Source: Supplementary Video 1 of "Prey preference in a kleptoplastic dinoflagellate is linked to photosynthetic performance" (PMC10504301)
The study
The authors work on Durinskia capensis, a single-celled dinoflagellate that eats diatoms and keeps their organelles, including plastids, for a limited time (kleptoplasty). They offer it different diatom species in culture, watch how it responds to them, and compare growth and the photosynthesis of the diatoms before and after they are eaten.

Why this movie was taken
It is a reference example of D. capensis behaviour towards diatoms, used to define what was scored when single diatom cells or clumps were added to cultures of starved D. capensis and observed under the microscope for up to 3 h. Light microscopy of live cells, colour camera (Zeiss Axiocam 305 color), one panel, no fluorescent marker mentioned; colours are those of the light image. The diatom species and the length of any starvation are not stated for this movie. No labels, clock or scale bar are visible in the first and last frames. Camera recordings were limited to 15 min; the frame interval and playback speed are not given.

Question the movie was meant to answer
How does D. capensis behave around a diatom during the recording?

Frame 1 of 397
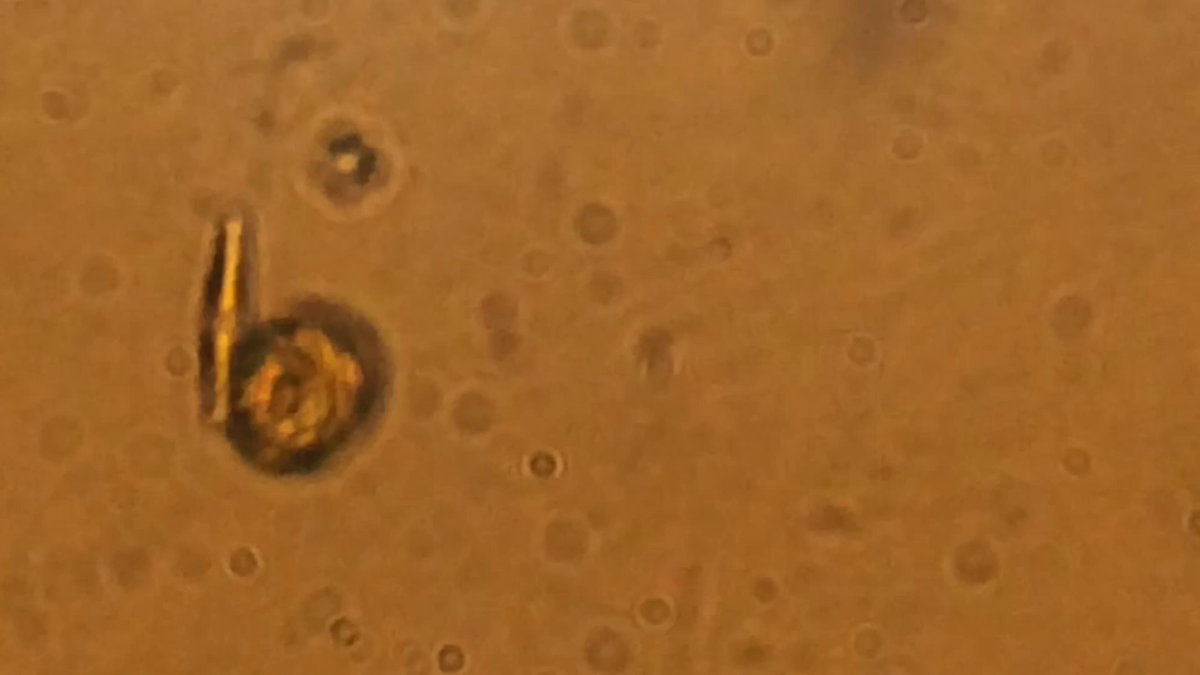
The system is a predator and a possible meal: *Durinskia capensis*, a swimming thecate dinoflagellate, and a pennate diatom, an alga enclosed in a rigid silica frustule. Dinoflagellates like this one swim with two flagella, one running in a girdle groove and one trailing from the sulcus on the ventral side. From other work, *D. capensis* does not swallow diatoms: it attaches by its ventral side, pierces the prey with a feeding tube, the peduncle, and sucks out plastids and other organelles, leaving the frustule and cell membrane behind (PMC6642167). The stolen plastids work for a limited time, so it must feed again. The experiment asks what the cell does when it meets a diatom: ignore it, inspect it, attack it, or feed.

Here the two cells already lie side by side. The rounded cell is presumably *D. capensis*, and its pigmented lobes are probably plastids from earlier prey, so it is not visibly emptied of them. The slender cell alongside is the diatom, seen edge-on or naturally narrow, its pigmented content still in place. It is slightly longer than the dinoflagellate is wide, which is no obstacle to a cell that feeds by suction. Their outlines meet, but a single projection cannot separate attachment from a close pass at another depth. No flagella or peduncle are resolved, so feeding has not been shown.

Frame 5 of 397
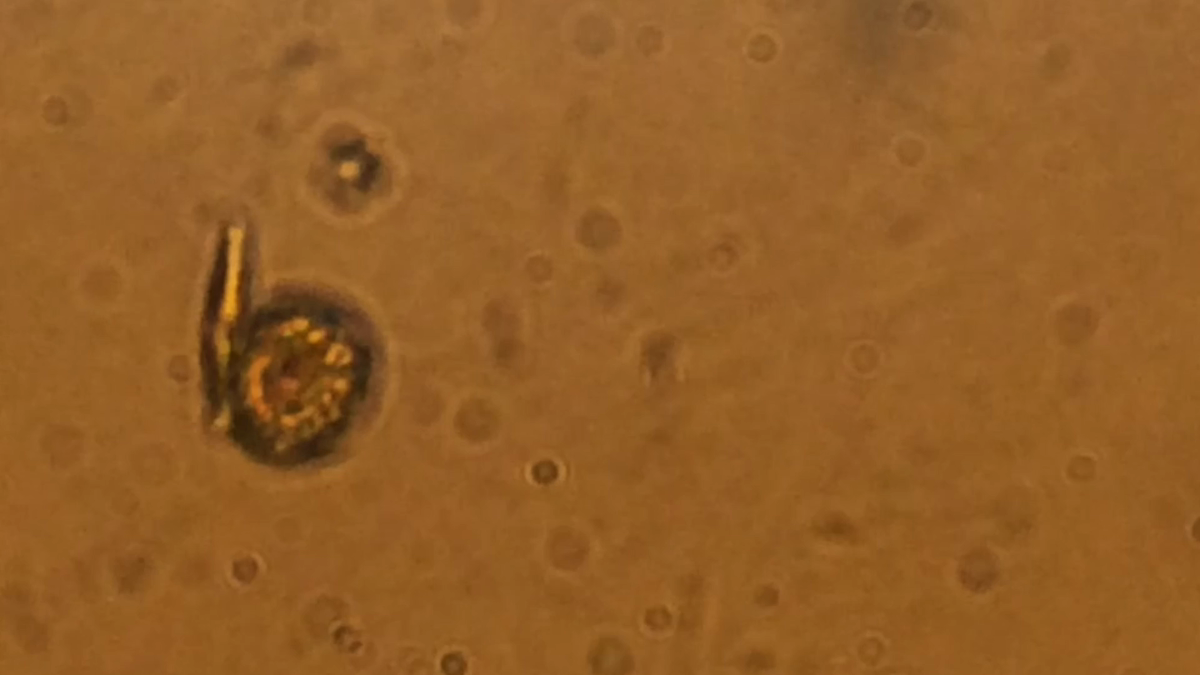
*D. capensis* stays at the diatom and tilts as it presses over it, which favours inspection or attack over a passing swim. Its plastid lobes shift from an irregular cluster to a clearer ring, mostly in the first step and then more slowly. Nearby particles hardly move, so the cell is probably turning under its own flagellar power, although flagella remain unresolved and a slight change in its depth could add to the effect.

The dinoflagellate edges toward the diatom, and its margin now partly obscures the diatom's lower half. The diatom keeps its position and length, with its far end free. The overlap could be contact or the predator sliding over or under it. An orange-red arc on the diatom-facing side forms part of the plastid ring, so it is probably plastid; a small reddish spot that appears inside the ring is a better candidate for the eyespot. In *D. capensis* the eyespot lies on the ventral side, the side used for attachment (PMC6642167), but one spot seen in projection does not show which face meets the prey.

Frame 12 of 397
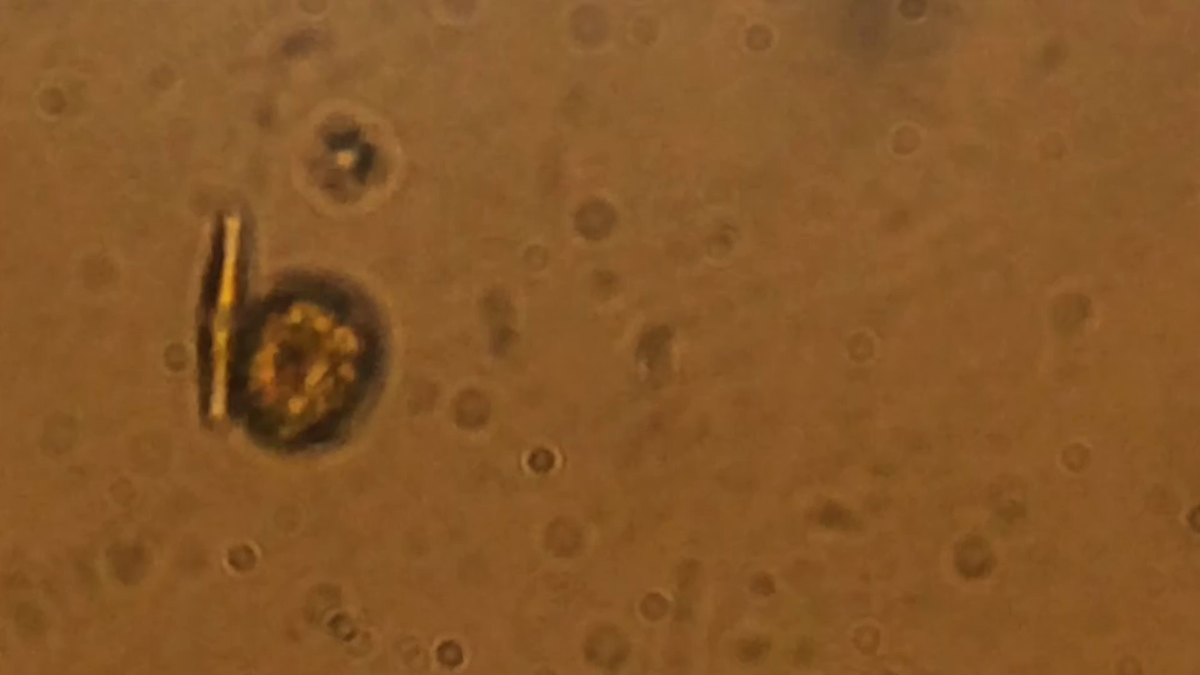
*D. capensis* completes one press and retreat at the diatom's lower half, so this looks like the start of an attack or close inspection. It first advances farther until it hides the diatom's lower tip, then backs off abruptly and re-exposes the whole half. During the retreat its plastid ring breaks into a different pattern and its outline briefly becomes broader and more angular, then rounder again. The stiff theca makes tilting a likelier cause than true deformation. Flagellar beating probably drives the move, though no flagella are resolved.

The diatom is uncovered with its full length and pigmented content apparently intact, so the overlap was reversible covering with no sign of suction. The diatom moves only with the slight drift shared by surrounding particles, so it is not visibly towed. That argues against a rigid hold, but a slack tether or brief touches remain possible, and a diatom stuck to the bottom would not move either. The reddish spot inside the ring is lost from view as the cell tilts back, so it may lie on a face that turns toward the diatom only during the press, but this is a guess.

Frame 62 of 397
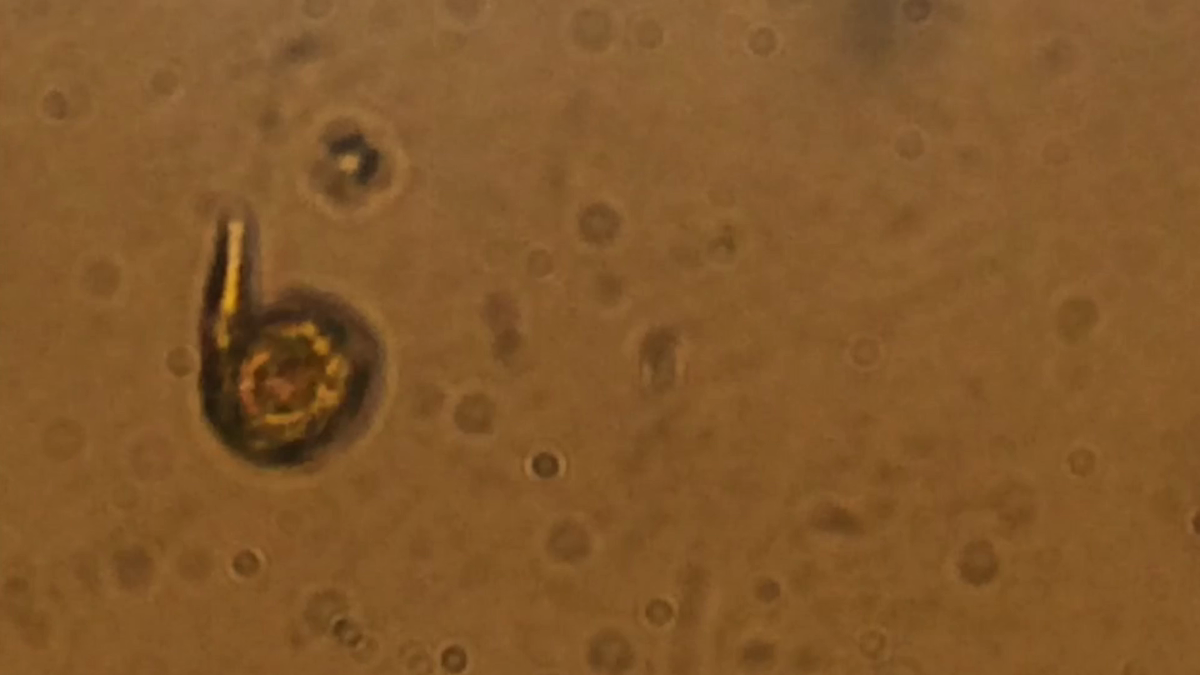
*D. capensis* rocks rhythmically against the same half of the diatom, which looks like a sustained, repeated attack. Over this stretch it covers and uncovers that half about five times, once every nine frames or so, pressing on gradually and pulling back more abruptly. Each retreat exposes the diatom's full length with pigment inside, so the current overlap is another repeat and gives no evidence of feeding. The free half keeps its place and the diatom is not rocked along, so the predator is doing the moving; the diatom may be stuck to the bottom.

The dinoflagellate returns to nearly the same pose in each cycle: a clear plastid ring with a reddish spot inside it when over the prey, a more granular or streaked pattern when withdrawn. That is a to-and-fro tilt, not continuous spinning, and it keeps roughly one side toward the diatom. The spot could be the eyespot, though pigmented food remains could look similar. Regular returns to one site suggest local attraction, or a short tether or stalk-like contact around which the cell swings, neither of which is visible.

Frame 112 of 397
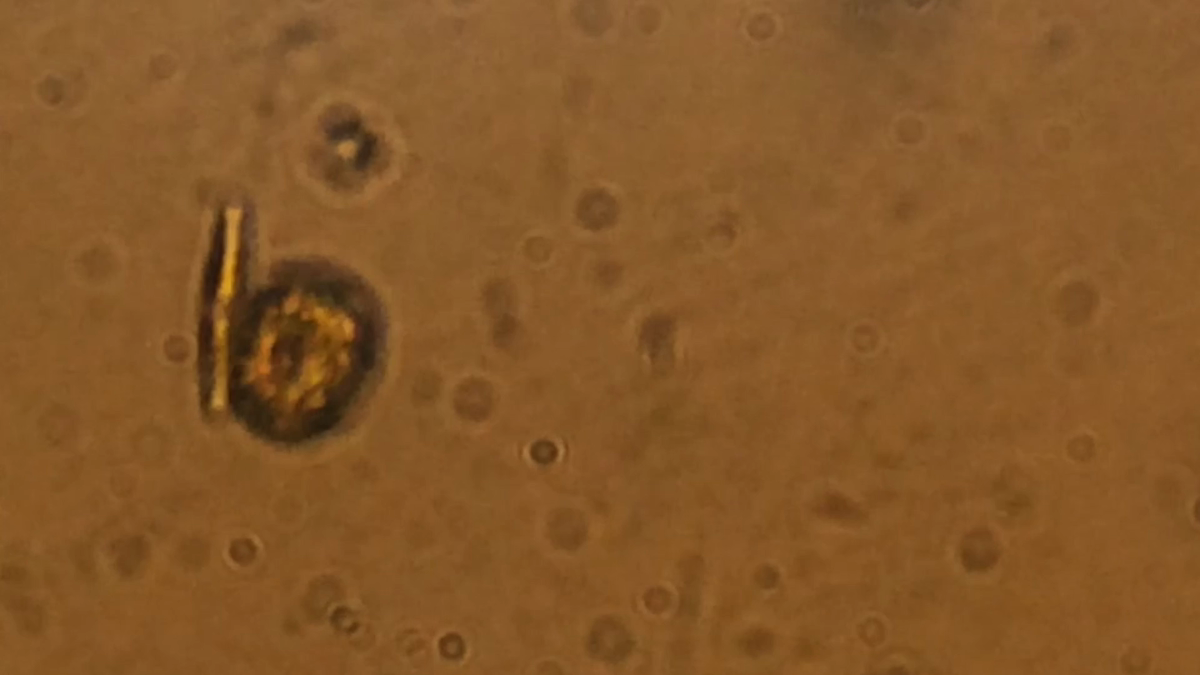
*D. capensis* keeps up the same rocking attack on the diatom's lower half, with no pause or change of flank. It covers that half and withdraws about six times, again roughly every nine frames, so the rhythm has held steady since the start. Such regularity fits an active, repeated motor pattern better than random swimming beside an obstacle, although no flagella or peduncle can be seen and its purpose, perhaps probing for a place to pierce, is a guess.

An orange-red arc of the plastid ring stays on the diatom-facing side throughout, so the cell tilts to and fro with roughly one side toward the prey. The reddish spot inside the ring shows whenever the predator is over the diatom and is dimmer or hidden when it withdraws. At the end of this stretch the cell is withdrawn and the whole diatom is exposed, its length and pigment apparently unchanged. The diatom does not rock with the predator, which gives no evidence of towing. No removal of the diatom's contents is visible.

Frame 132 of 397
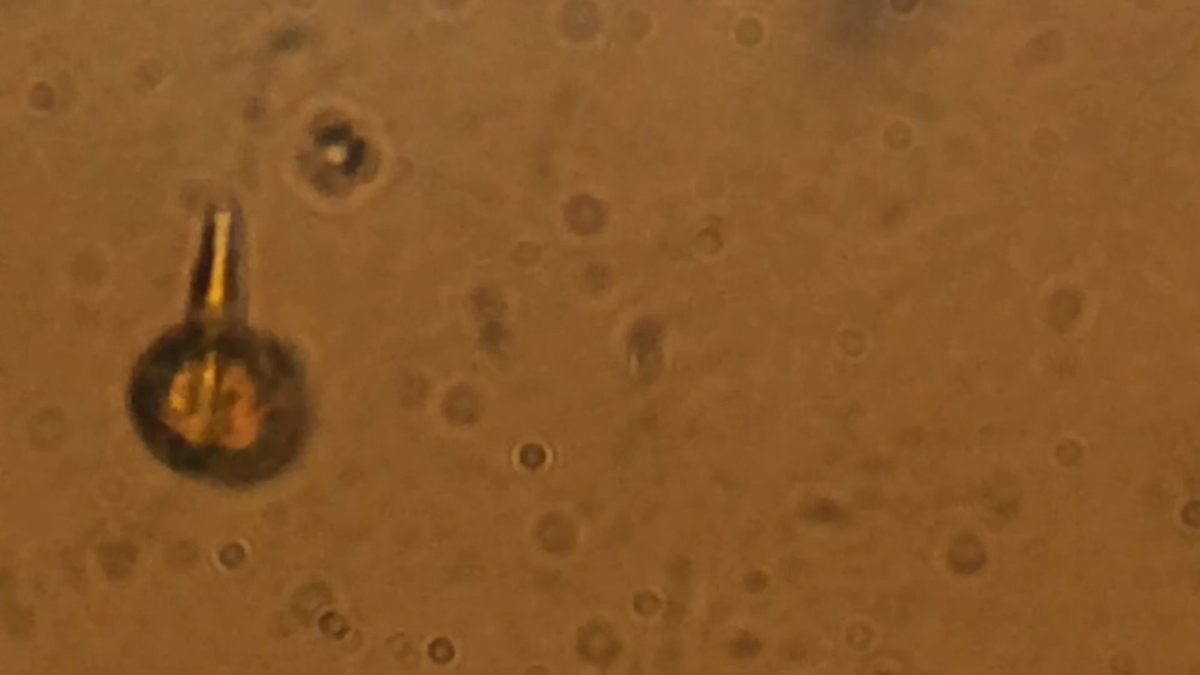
*D. capensis* breaks off its rhythmic rocking and moves squarely onto the diatom. It first makes two more presses against the prey, covering the lower half, backing off to expose it, then covering it again, with the arc of its plastid ring still facing the diatom. Then over a few frames it turns and slides across by about half its own width. The plastid ring blurs and breaks into two lobes, and the outline becomes broader, which fits a stiff-walled cell showing a different side.

A bright streak between the lobes continues the line of the exposed diatom, so the diatom's lower half is probably visible through or across the predator, which lies above or beneath it. The two lobes may be the plastid-filled halves of the cell on either side of the girdle; in that case the girdle, and not the sulcus, lies along the diatom. The free half keeps its length and the diatom only shares the particles' drift. The predator may be positioning its ventral feeding side, but no peduncle is resolved and feeding remains unshown.

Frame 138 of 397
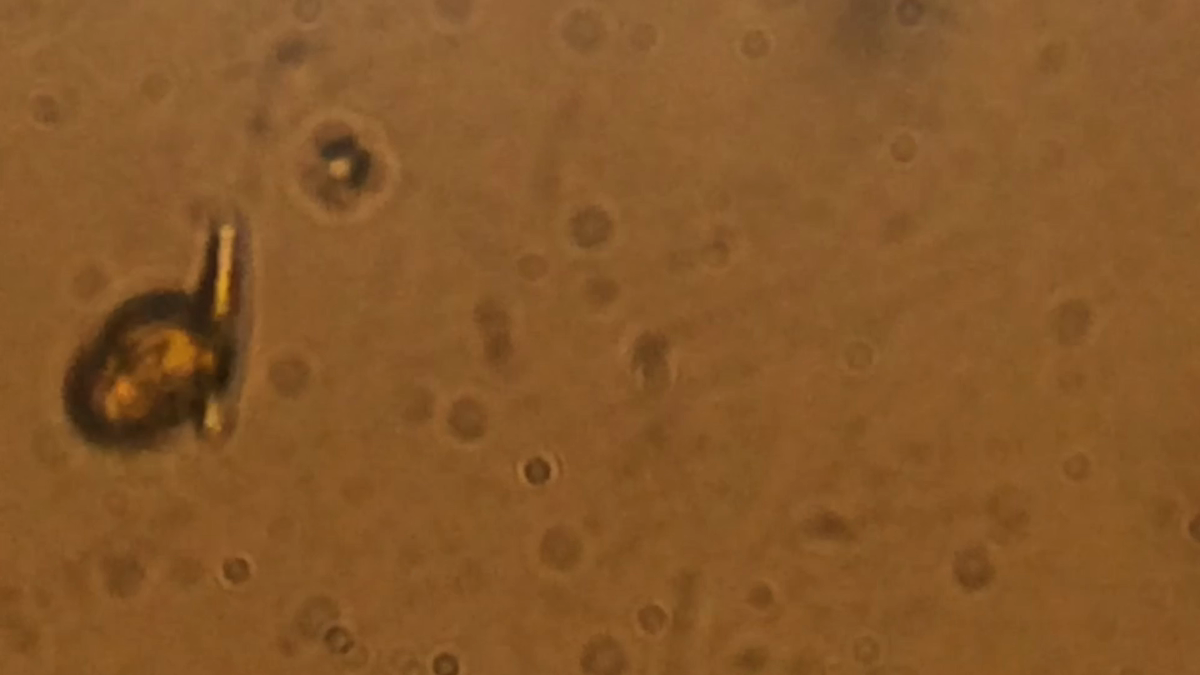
*D. capensis* rolls right over the diatom and comes off on the opposite flank, so the straddle was part of a change of side in an attack that continues. Its outline first blurs on one side and narrows in a quick turn as it leaves the frustule, then holds fairly steady beside the diatom. It then swings so that its long axis points obliquely at the diatom, with one end against the middle of the frustule. A stiff-walled, somewhat flattened cell turning from its broad face to its edge would give this change without deforming.

The diatom's lower tip reappears beyond the predator, in line with the free half and with the overall length apparently unchanged, so the overlap was again reversible. The diatom shares only the particles' drift and is not visibly dragged or turned. Pivoting around one spot fits local contact, a short tether or a peduncle, but the dark margin hides the junction and none of these is resolved.

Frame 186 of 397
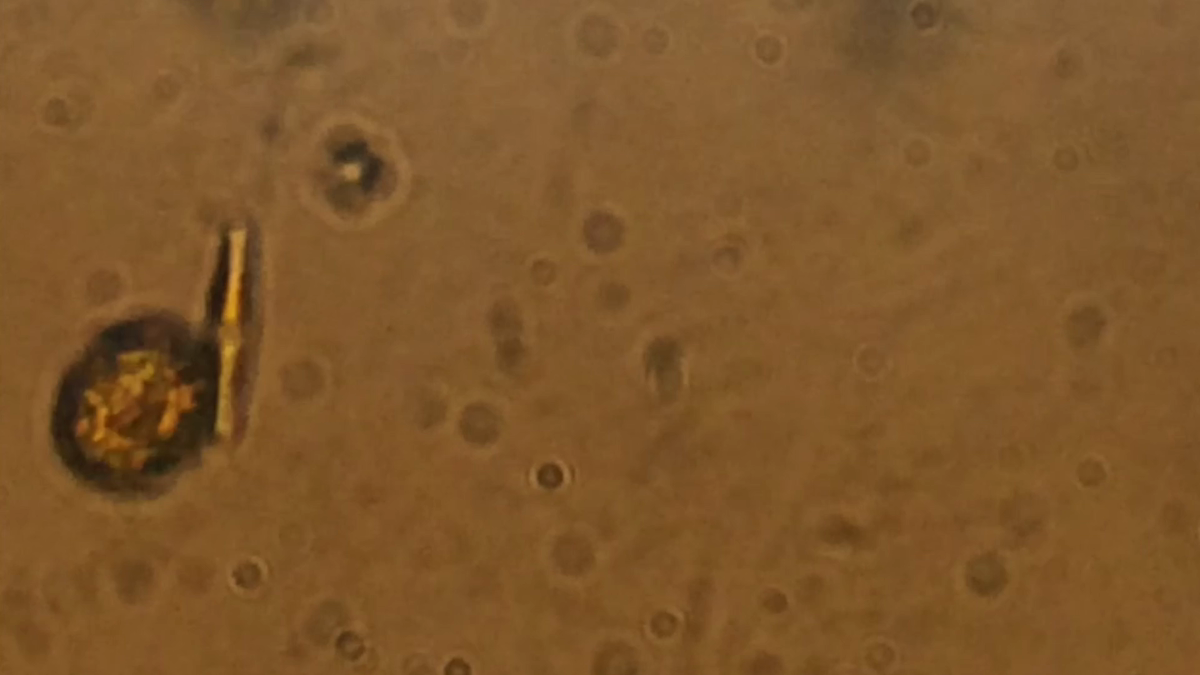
*D. capensis* resumes its rocking attack from the new flank, again without visible feeding. It covers the diatom's lower half and withdraws about seven times in this stretch, once every seven to eight frames, slightly quicker than on the first flank. The rhythm therefore belongs to the attack itself and not to one side of the prey. Its outline opens from narrow to nearly round and its plastids from two lobes to a granular ring, as expected when a stiff, flattened cell turns its broad face back to view. Orange-red material again lies mainly on the diatom-facing side, now the mirror image of its earlier position, so a preferred face toward the prey remains possible.

Between presses the diatom is exposed along its whole length, still pigmented in both halves, with a paler middle that may be the gap between two plastids. Its length is unchanged and it moves only with the particles' drift. The contact region slides gradually toward the diatom's lower end, which suits repeated touching or a slack tether better than a fixed grip, but the junction remains unresolved.

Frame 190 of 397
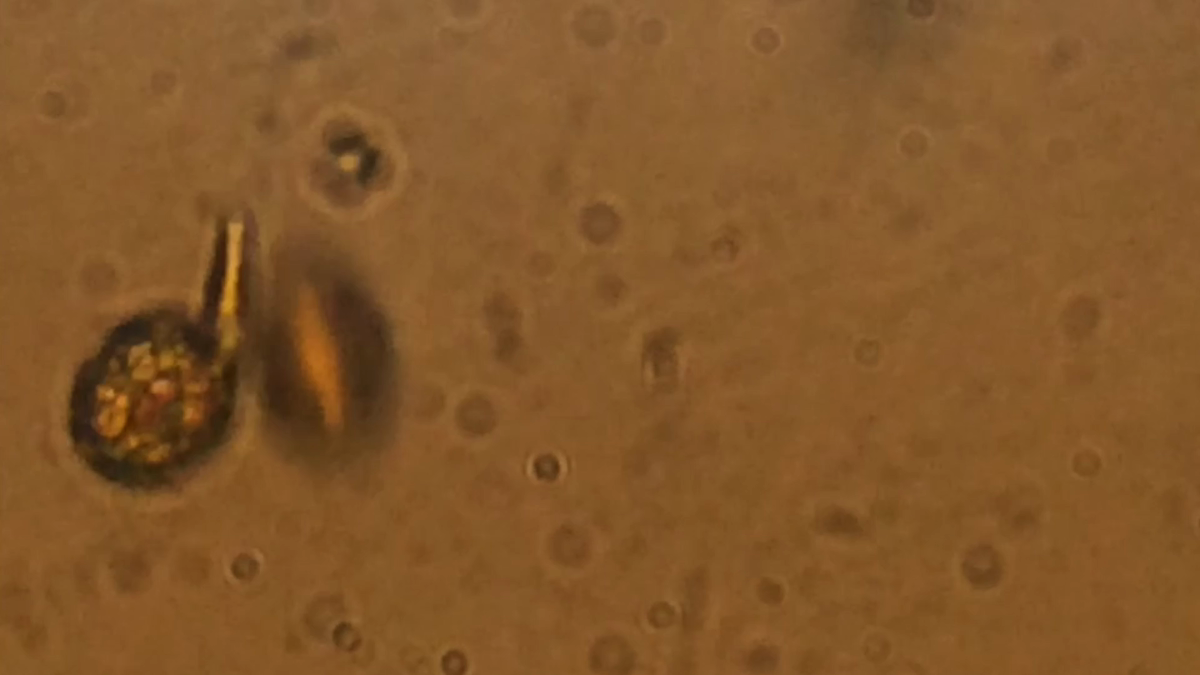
A second pigmented swimmer, probably another *D. capensis*, arrives at the occupied diatom. It enters from beyond the diatom's free end, crosses over that half at what is probably another depth, since it is out of focus, and comes alongside on the side opposite the first cell. Its pigment changes from two bands to one oblique streak, as expected of a dinoflagellate rolling as it swims. It advances steadily without visibly slowing, so this may be chance traffic rather than recruitment. In other dinoflagellates, chemicals leaking from prey or from feeding neighbours draw in more cells, but one pass cannot show that here.

Meanwhile the first *D. capensis* slides back onto the diatom's lower half and hides it, while its plastids re-sort into separate granules with a small turn. This starts before the newcomer reaches the diatom, so a push is unlikely. The free half reappears unchanged and undisplaced, giving no evidence of ingestion.

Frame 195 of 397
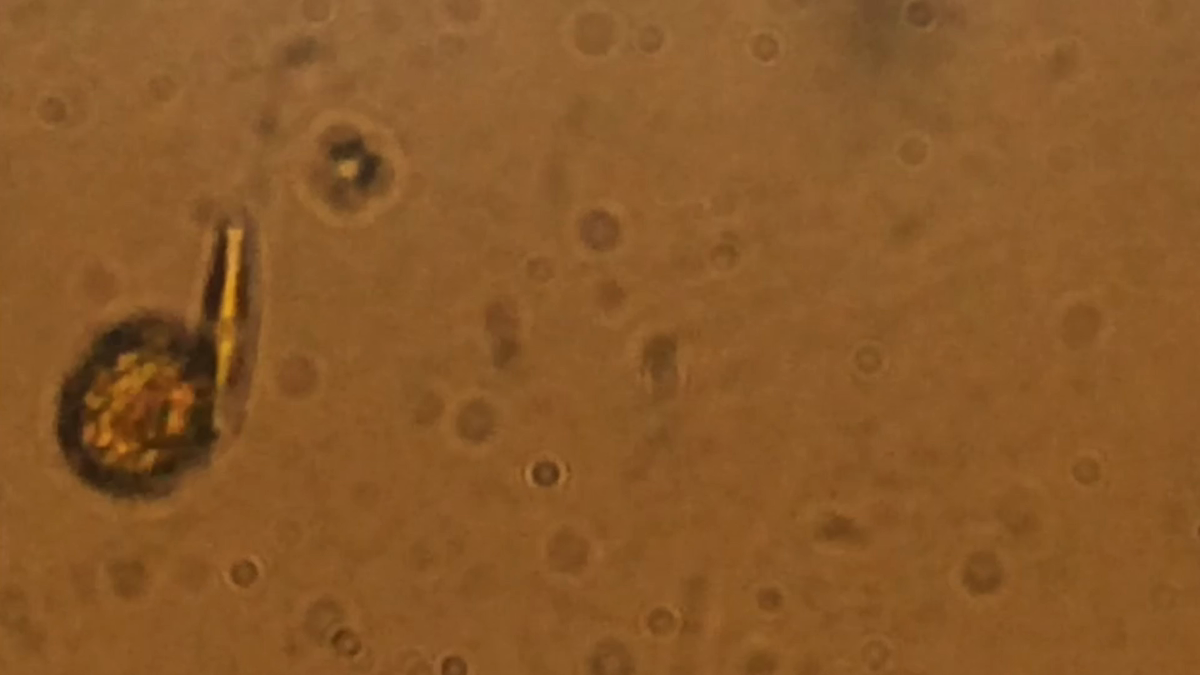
The second swimmer passes the diatom without stopping and leaves in a nearly straight line at an even pace. It shows no slowing, circling or turn back toward the prey, so this pass favours chance traffic over recruitment. If it was at another depth, as its blur suggests, it may never have come close enough to sense the diatom.

The first *D. capensis* stays at the prey. It holds over the diatom's lower half while the other cell departs, then slips sideways and exposes that half again, turning slightly as its plastid pattern changes and orange-red material reappears on the diatom-facing side. This shift comes mainly after the newcomer has moved away, and neither the diatom nor nearby particles are displaced, so its own swimming explains it better than a wake.

The diatom reaches its usual length again, so the covering was not engulfment. Its pigment strand narrows toward a paler lower tip, but the predator's dark margin still overlaps that side, so this does not show that contents were removed.

